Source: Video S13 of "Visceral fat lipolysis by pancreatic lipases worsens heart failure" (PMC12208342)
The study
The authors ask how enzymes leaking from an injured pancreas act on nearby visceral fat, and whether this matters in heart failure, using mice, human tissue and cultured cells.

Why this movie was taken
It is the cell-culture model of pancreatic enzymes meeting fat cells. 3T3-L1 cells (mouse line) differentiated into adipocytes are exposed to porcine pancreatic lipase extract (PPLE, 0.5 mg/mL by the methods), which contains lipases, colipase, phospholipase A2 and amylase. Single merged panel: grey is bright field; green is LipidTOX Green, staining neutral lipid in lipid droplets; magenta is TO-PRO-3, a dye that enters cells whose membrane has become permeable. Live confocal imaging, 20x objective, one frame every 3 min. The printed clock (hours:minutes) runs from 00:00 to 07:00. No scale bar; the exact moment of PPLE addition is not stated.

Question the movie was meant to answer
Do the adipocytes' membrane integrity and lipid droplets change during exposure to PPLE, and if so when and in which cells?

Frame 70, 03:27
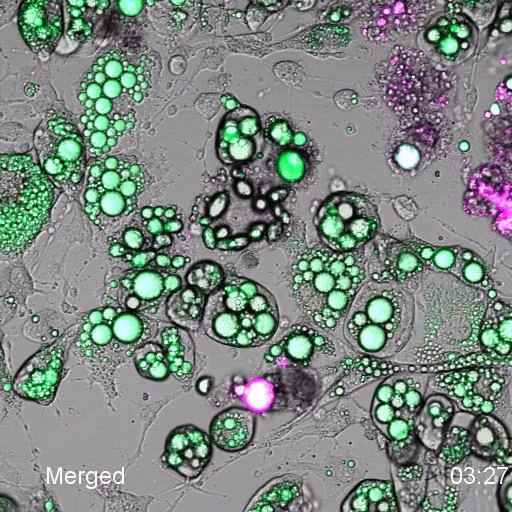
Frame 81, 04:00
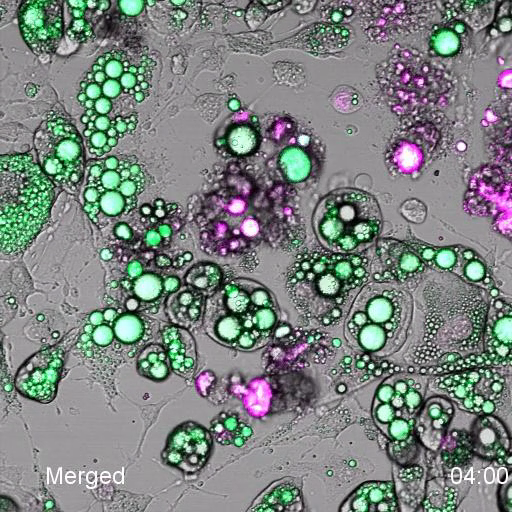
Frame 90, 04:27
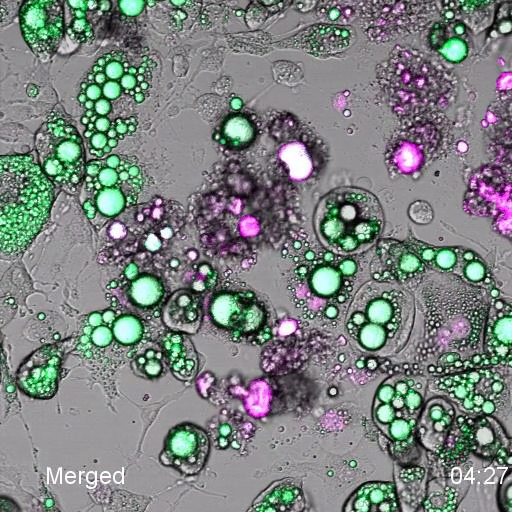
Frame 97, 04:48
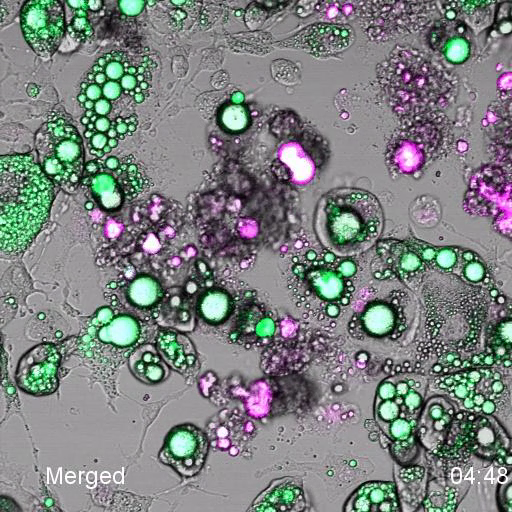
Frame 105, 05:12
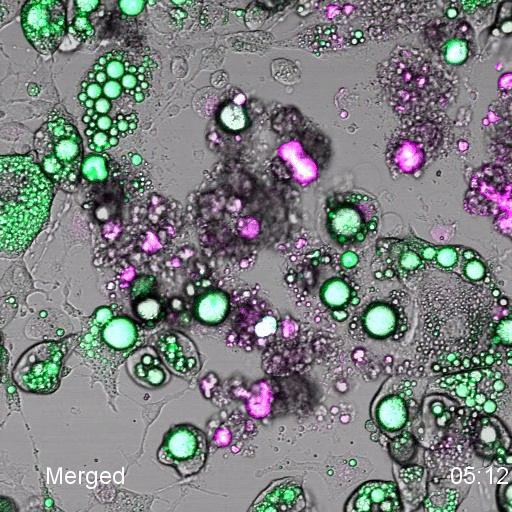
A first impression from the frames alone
Whole fat droplets take up TO-PRO-3 while still LipidTOX-bright, then lose LipidTOX. Seen: smooth droplets with no nucleus inside gain strong TO-PRO-3 across their area while LipidTOX stays high. In the longest-followed droplets, LipidTOX falls only later. Known: TO-PRO-3 is a cationic nucleic acid dye, so oil should not bind it. Inference: fatty acids or soaps made by lipase may take up the dye, making it an accidental reporter of lipolysis droplet by droplet. If so, total TO-PRO-3 area would overstate cell death and partly measure hydrolysis. Bleed-through, dye exchange or DNA stuck to droplets are alternatives.

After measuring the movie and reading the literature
Death dye fills fat droplets when lipase works
In fat cells exposed to active pancreatic enzymes, the dye meant to mark dead cells also fills whole fat droplets, which it did not do in dead cells where the fat-splitting enzyme was blocked, so some of the "cell death" signal may really be altered fat.

No test here identifies what the dye binds: cell-free droplets, DNase and dye-free controls were not available. What is seen is as follows.

In extract-treated adipocytes, droplets of a failed cell fuse into a large globule, which then takes on TO-PRO-3 throughout, turning green, white, magenta. Four of four tracked globules, chosen because they turn, show red reaching saturation over about 20-45 min while green is at ceiling; green falls later in three and hardly in the fourth. The merge mixes in bright field and clips green, so the lag is censored.

Single-channel movies of a second lipase experiment give an independent check. Early TO-PRO-3 (f41) is not on droplets: 20% overlap against 37% for a shifted image. From f71 on, 75-83% of TO-PRO-3 area is LipidTOX-positive against 5-8%. Of 45 large blobs, 37 were LipidTOX-bright when TO-PRO-3 crossed half maximum. Most equally bright droplets carried no TO-PRO-3 earlier, so this is not bleed-through. Later LipidTOX loss is partial and some blobs keep it, so "then lose LipidTOX" is too strong.

Cell death alone does not do this. Under orlistat, droplets of three of three dying or dead cells stay green to 7 h, though dye in two of those cells fades early. With phospholipase alone, or with phospholipase and catalytically dead lipase, dye spots lie beside green droplets; these are figures read by eye. With a phospholipase inhibitor, where lipase is still active, globules do turn. Active lipase is the common factor in the conditions examined; that is association. Binding to fatty acid or soap is inference, and lipase-dependent DNA coating is the main rival, since the lipase combination also releases most DNA. Against a universal reporter, some droplets go grey with no dye.

The paper shows the effect in Figs 6B and 7D1 without remark and treats TO-PRO-3 as death. Its conclusions also rest on LDH and fatty-acid release, and phospholipase alone gives dye uptake away from droplets, so they do not collapse. But TO-PRO-3 area in lipase conditions is not purely a death measure. Whether their counts are affected is unknown, because the counting reference was not found.

The nearest opened precedent is Rhodamine B lighting up lipase products on plates. What remains new is the same kind of effect with a death dye in adipocyte droplets; I found no report of it.

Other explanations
DNA/nucleoprotein coating or entering altered droplets: about 20%. For: HbPLA2+lipase releases the most dsDNA (Fig 7G), and orlistat lowers it. Against: smooth signal across the interior; phospholipase-only dead cells do not show it. Not excluded.
LipidTOX bleed-through: <5%. Many saturated LipidTOX pixels have no TO-PRO-3; bright control and orlistat droplets do not turn.
LipidTOX emission shift in a polar fatty-acid phase: about 5%; would also need lipase, but red persists where LipidTOX has fallen.
Bright-field lensing: may add to early whitening, cannot give R>G or the single-channel result; <3% as sole cause.
mCherry bleed: possible only in S19; PPLE contains no mCherry; <2%.
Droplets moving into a fixed measuring spot: explains simultaneous step rises in some S19/S20 traces, not the tracked droplets.

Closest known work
Nearest opened: PMC5852558, which states that Rhodamine B (cationic by established knowledge) binds fatty acids, mono- and diglycerides and fluoresces, the basis of lipase plates. Same: a dye reporting lipase products. Differs: dye, fungal plates, no single droplets, no death assay.
PMC12208342 (source, opened): same movies; notes the parallel of TO-PRO-3 and LipidTOX loss but reads TO-PRO-3 as death.
PMC8623074 (not opened; abstract opening): a Nile Blue analogue stains yeast droplets; no lipase.
PMC6482146 (not opened): propidium iodide misreports viability through extracellular nucleic acid, not fat.
Left as new, within ten or fewer word-matched searches: TO-PRO-3 filling adipocyte droplets under active lipase, and the caution for death counts. Ref 32 was not found, so prior images there are unchecked.

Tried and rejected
Full unmixing of the merge: rejected, G clipped and bright field unknown. Fixed circles lost droplet A; tracking used. Blob detector on merges, f141: PPLE 7, var-Na 5, orlistat 0, control 0; but it flagged 1 blob at f81 in orlistat (by eye a pink body without LipidTOX) and 2 at f41 in var-Na that are gone by f61 (not checked individually), and it misses ragged droplets, so only supporting. The orlistat 'dead1' tracker slid off its droplet; montage used. Bleed-through tested and rejected. Overlap at f41 in S19/S20 was below the shifted control: early dye is not droplet dye.

